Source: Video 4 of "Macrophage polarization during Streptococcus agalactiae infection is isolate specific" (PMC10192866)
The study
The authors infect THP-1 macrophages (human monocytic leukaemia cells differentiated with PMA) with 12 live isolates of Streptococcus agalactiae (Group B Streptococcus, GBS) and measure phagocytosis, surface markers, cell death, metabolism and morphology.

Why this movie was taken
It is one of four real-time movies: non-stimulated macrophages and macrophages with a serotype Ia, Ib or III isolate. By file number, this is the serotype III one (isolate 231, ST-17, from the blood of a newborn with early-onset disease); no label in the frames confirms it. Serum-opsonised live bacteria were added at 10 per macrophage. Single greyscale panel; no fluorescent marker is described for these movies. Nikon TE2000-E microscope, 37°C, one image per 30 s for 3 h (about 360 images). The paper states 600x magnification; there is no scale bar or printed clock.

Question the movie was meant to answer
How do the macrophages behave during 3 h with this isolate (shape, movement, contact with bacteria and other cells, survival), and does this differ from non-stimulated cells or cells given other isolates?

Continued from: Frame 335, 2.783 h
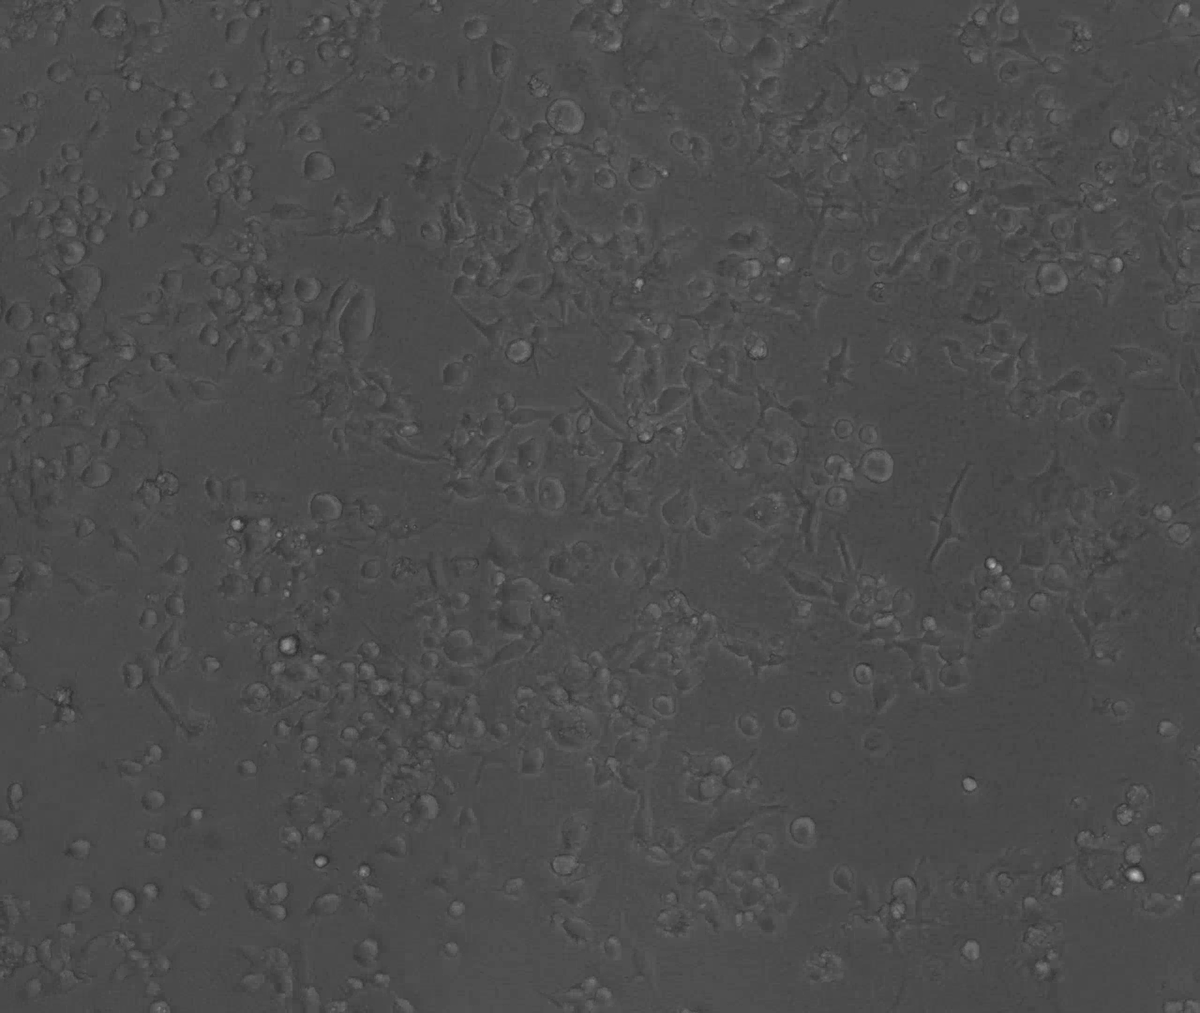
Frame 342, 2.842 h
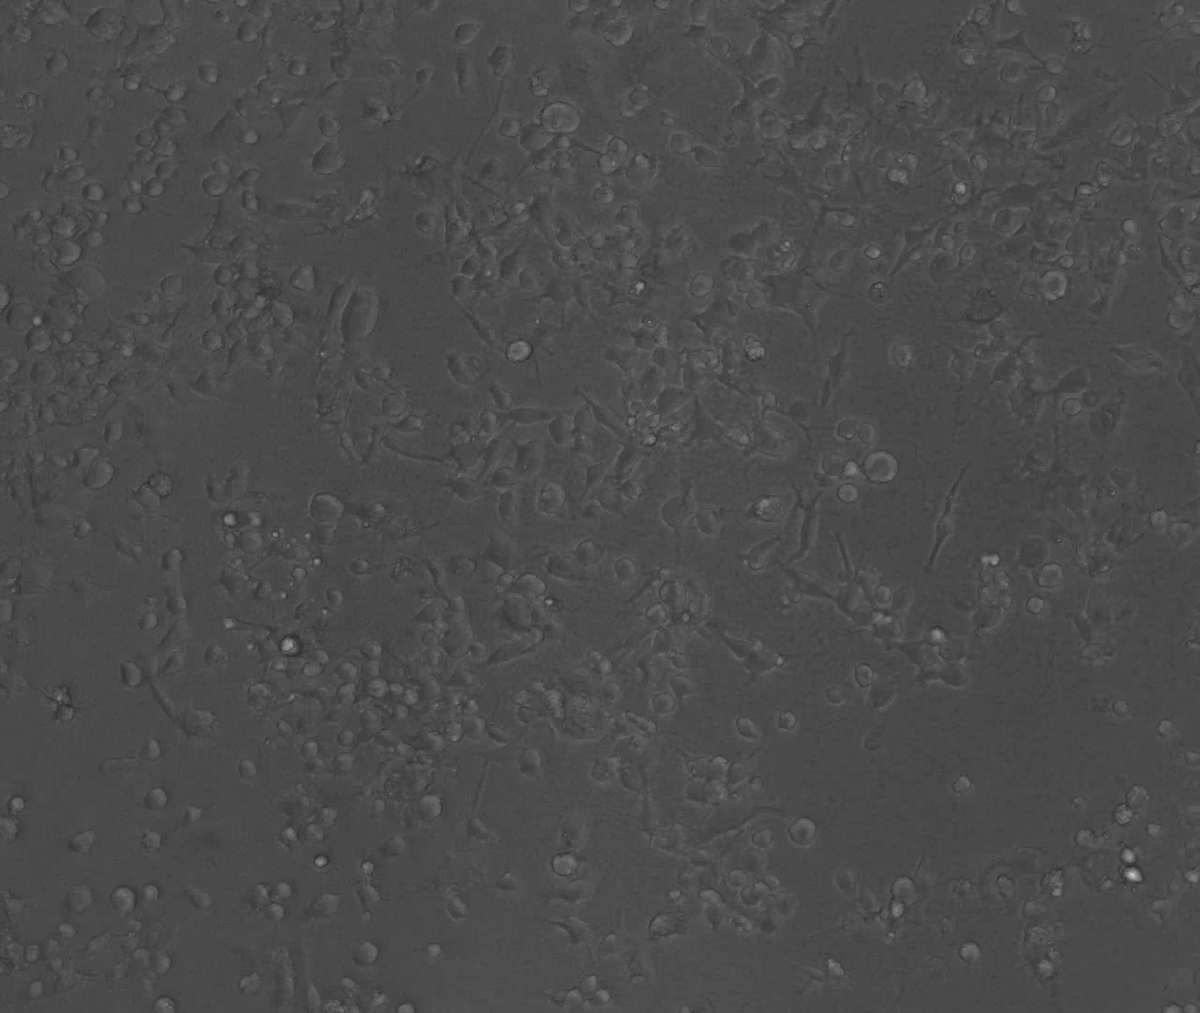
The anchored macrophages are still switching between elongation and rounding, so their cytoskeletons remain active late in the recording. Above and left of the slender spindle, a small branched cell stretches into a second spindle between 2.800 and 2.817 h and then keeps that shape, probably as protrusion along one axis is matched by withdrawal of its side feet. Nearby, the isolated cell goes the other way: it loses its thin margin and is compact again by about 2.817 h, so the respreading noted earlier was brief. Farther left, a branched cell gathers in its processes and becomes refractile, consistent with adhesion release and contraction.

The large round cell beside the spindle keeps its smooth rim. The small refractile body wedged between it and its round neighbours, there since before this interval, lengthens at about 2.80 h and is compact and bright again by 2.825 h. Such a reversible change suggests a small living cell rather than a bleb or debris.

These cells change independently while most of their neighbours hold still, so this is ordinary turnover rather than a shared response. Widespread lysis is not seen; the fine specks persist in the gaps, and uptake remains unresolved.

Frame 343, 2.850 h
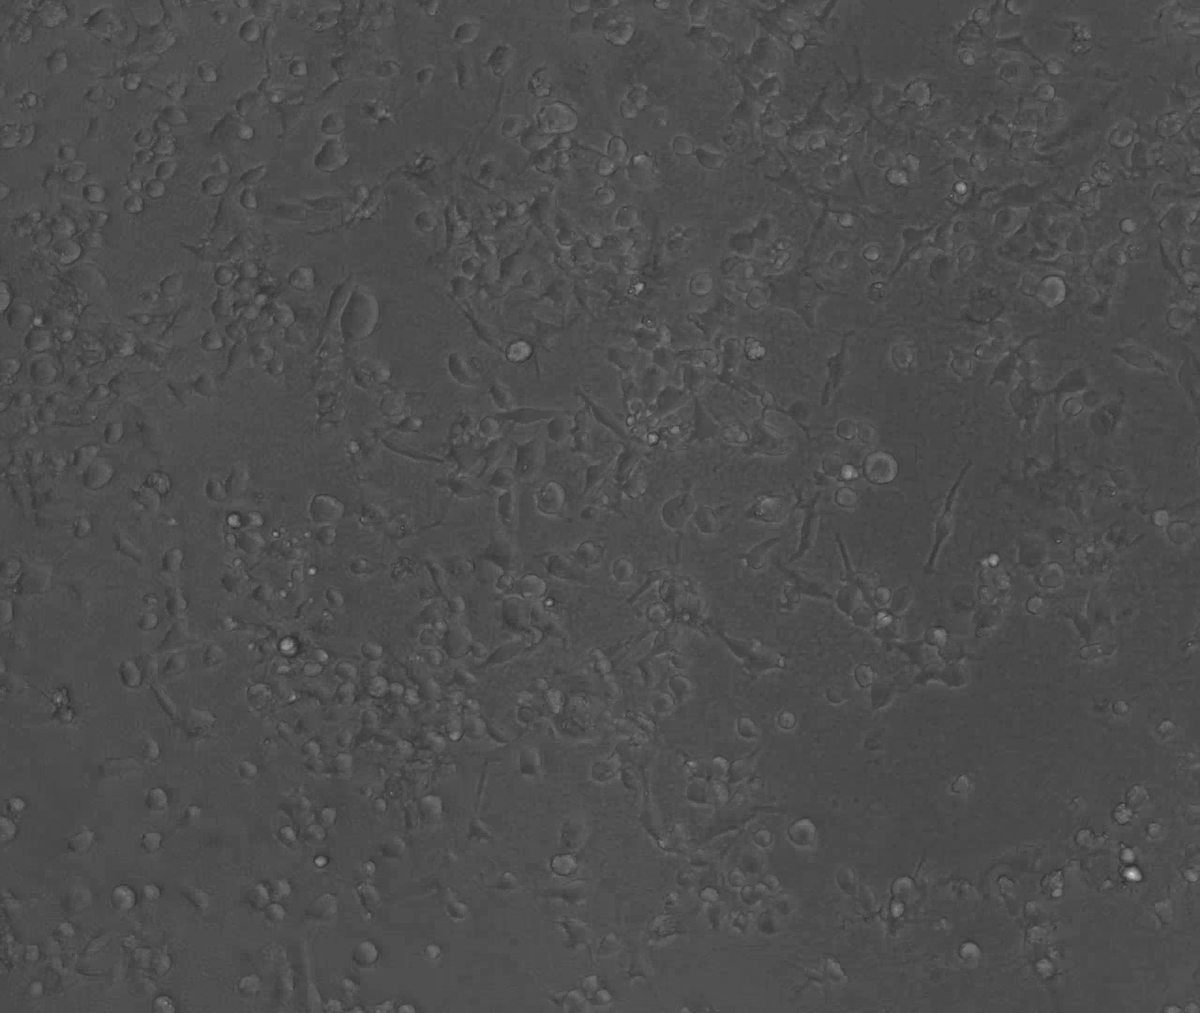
The macrophages mostly hold their attachments over this single nominal 30 s step, with small, local shape changes on top. Below the slender spindle, a nearby cluster's flattened, joined bodies now read as several separate oval cells. Retraction at their shared edges could do this, but darker cell margins across the field suggest a focus shift that would also reveal existing boundaries. Two rounded cells in and beside the open area below become more pointed on one side, probably through brief protrusion or uneven cortical tension. Both keep intact outlines. At the upper right, a mottled round cell looks smoother and fuller, which could be rounding or a change in height.

Both spindles keep their length, so the newer one's elongation is holding. The large round cell keeps its smooth rim, with the small refractile body still at its side, so that contact is at least briefly stable. No lysis is evident, and the specks show no clear increase, so bacterial uptake and toxin effects remain unresolved.

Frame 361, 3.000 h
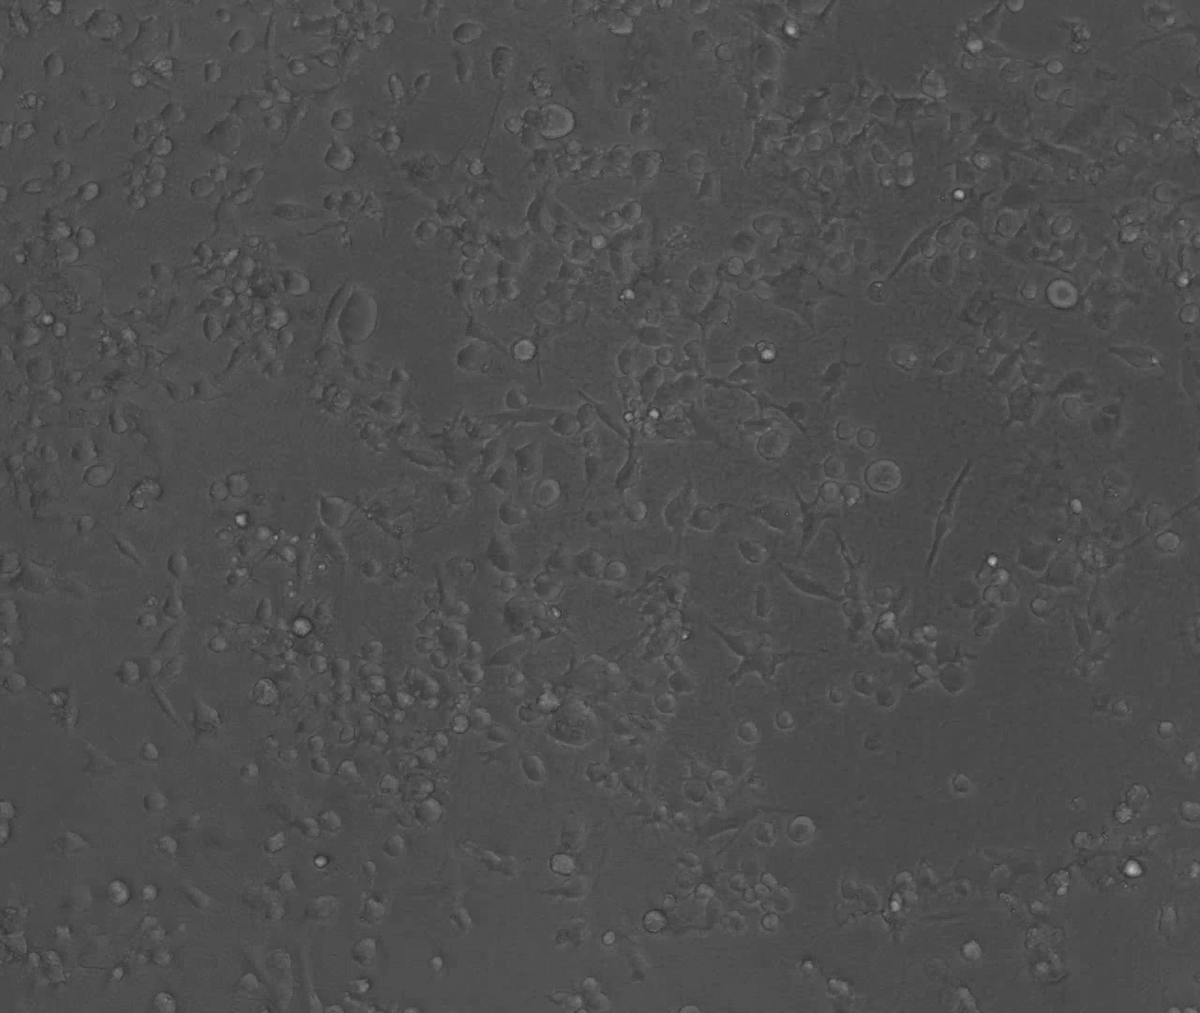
The macrophages end the 3 h still switching between spread and contracted states, so their cytoskeletons and adhesions keep turning over. Below the slender spindle and toward the centre, an elongated cell broadens from about 2.93 h into a star shape with several tapered arms by the last frames, probably through actin protrusion and new adhesions in several directions. The newer second spindle does the opposite: it shortens into a compact, branched body by about 2.90 h and stays that way. Near the centre, a broad, flat oval gives way to a smaller round cell in the last minute or two; rapid retraction could do this, but so could a neighbour overlapping it.

The large cell beside the slender spindle turns slightly angular, then regains its smooth rim, while the bright body at its side is lost from view by about 2.92 h, leaving small round cells nearby. The slender spindle and the broad process-bearing cell remain attached.

Widespread lysis is still not evident. Fine, shifting specks fill the gaps, unlike the clean gaps between unstimulated macrophages, so GBS have probably multiplied outside the cells. Unstimulated macrophages also show spindle and branched forms, so these shapes are not by themselves an effect of GBS, and uptake cannot be concluded.

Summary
PMA-differentiated THP-1 macrophages balance actin protrusion and adhesion against actomyosin contraction, and here that balance kept shifting cell by cell. At 0 h, round cells in grape-like clusters sat among spread, spindle and process-bearing cells. Refractile, round cells became more prominent, peaking at about 0.6–1.1 h, although focus drift adds to that impression. Around 0.2–0.95 h, loose cells regrouped, and thin, flattened cells probably pulled some neighbours into clusters. A few cells probably died early: one near the middle had broken into small bodies by 0.2 h, and in the lower right one fragmented and another faded into residue between 0.4 and 0.53 h. From 1.3 to 2 h, cells repeatedly rounded, respread, joined and parted. The angular, branched look after about 2.3 h arose mostly in one field-wide step, so focus explains much of it, but individual cells did respread at different times. The slender spindle and the broad process-bearing cell stayed attached throughout. Widespread lysis was not seen. Late in the movie, fine, shifting specks filled the cell-free gaps, probably bacteria growing outside the cells. Opsonin-driven uptake is known from other work; it was not visible here.

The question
The movie answers this partly. Most macrophages stay attached or intact for 3 h and keep changing shape, with reversible rounding and regrouping. Movement is mostly local, without obvious chemotaxis. Survival is inferred from outlines, with no viability dye: scattered cells fragment or collapse, but most do not. Contact with bacteria and uptake are not resolved. In the other movies, unstimulated macrophages round, spread, branch and regroup at a broadly similar pace, so these behaviours are not in themselves a response to GBS. The clearest difference is between the cells: the gaps stay clean without bacteria, fill with chains by 2 h and a dense lawn by 3 h with the serotype Ib isolate, and show finer, less definite specks here. With one movie per condition and differing focus and cell density, a smaller difference in cell behaviour cannot be ranked. The movie legend gives serotype III; the isolate number is inferred.

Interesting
1. Macrophages may assemble clusters by towing. A large round cell and then a bright cell approached a cluster along a thin, flattened bridge (0.2–0.95 h). I am moderately confident, as crawling remains possible. Blebbistatin or severing the bridge by laser should stop the approach, and LifeAct imaging would show its actin.

2. GBS probably multiply outside the macrophages faster than they are cleared, even after opsonisation. The specks strengthen after about 2.3 h and shift from frame to frame. I have moderate confidence, because a focus step at 2.317 h and image compression also add texture. Labelled bacteria, with inside/outside staining at set times, would separate growth, binding and uptake.

3. A few macrophages fragment within minutes in the first half hour or so while touching neighbours survive. The break-up is clear but its cause is not: toxin, engulfed bacteria or damage before recording are possible. Annexin V and a membrane-impermeant DNA dye, compared across live, killed and no bacteria, would distinguish apoptosis from lysis and show whether GBS is needed.

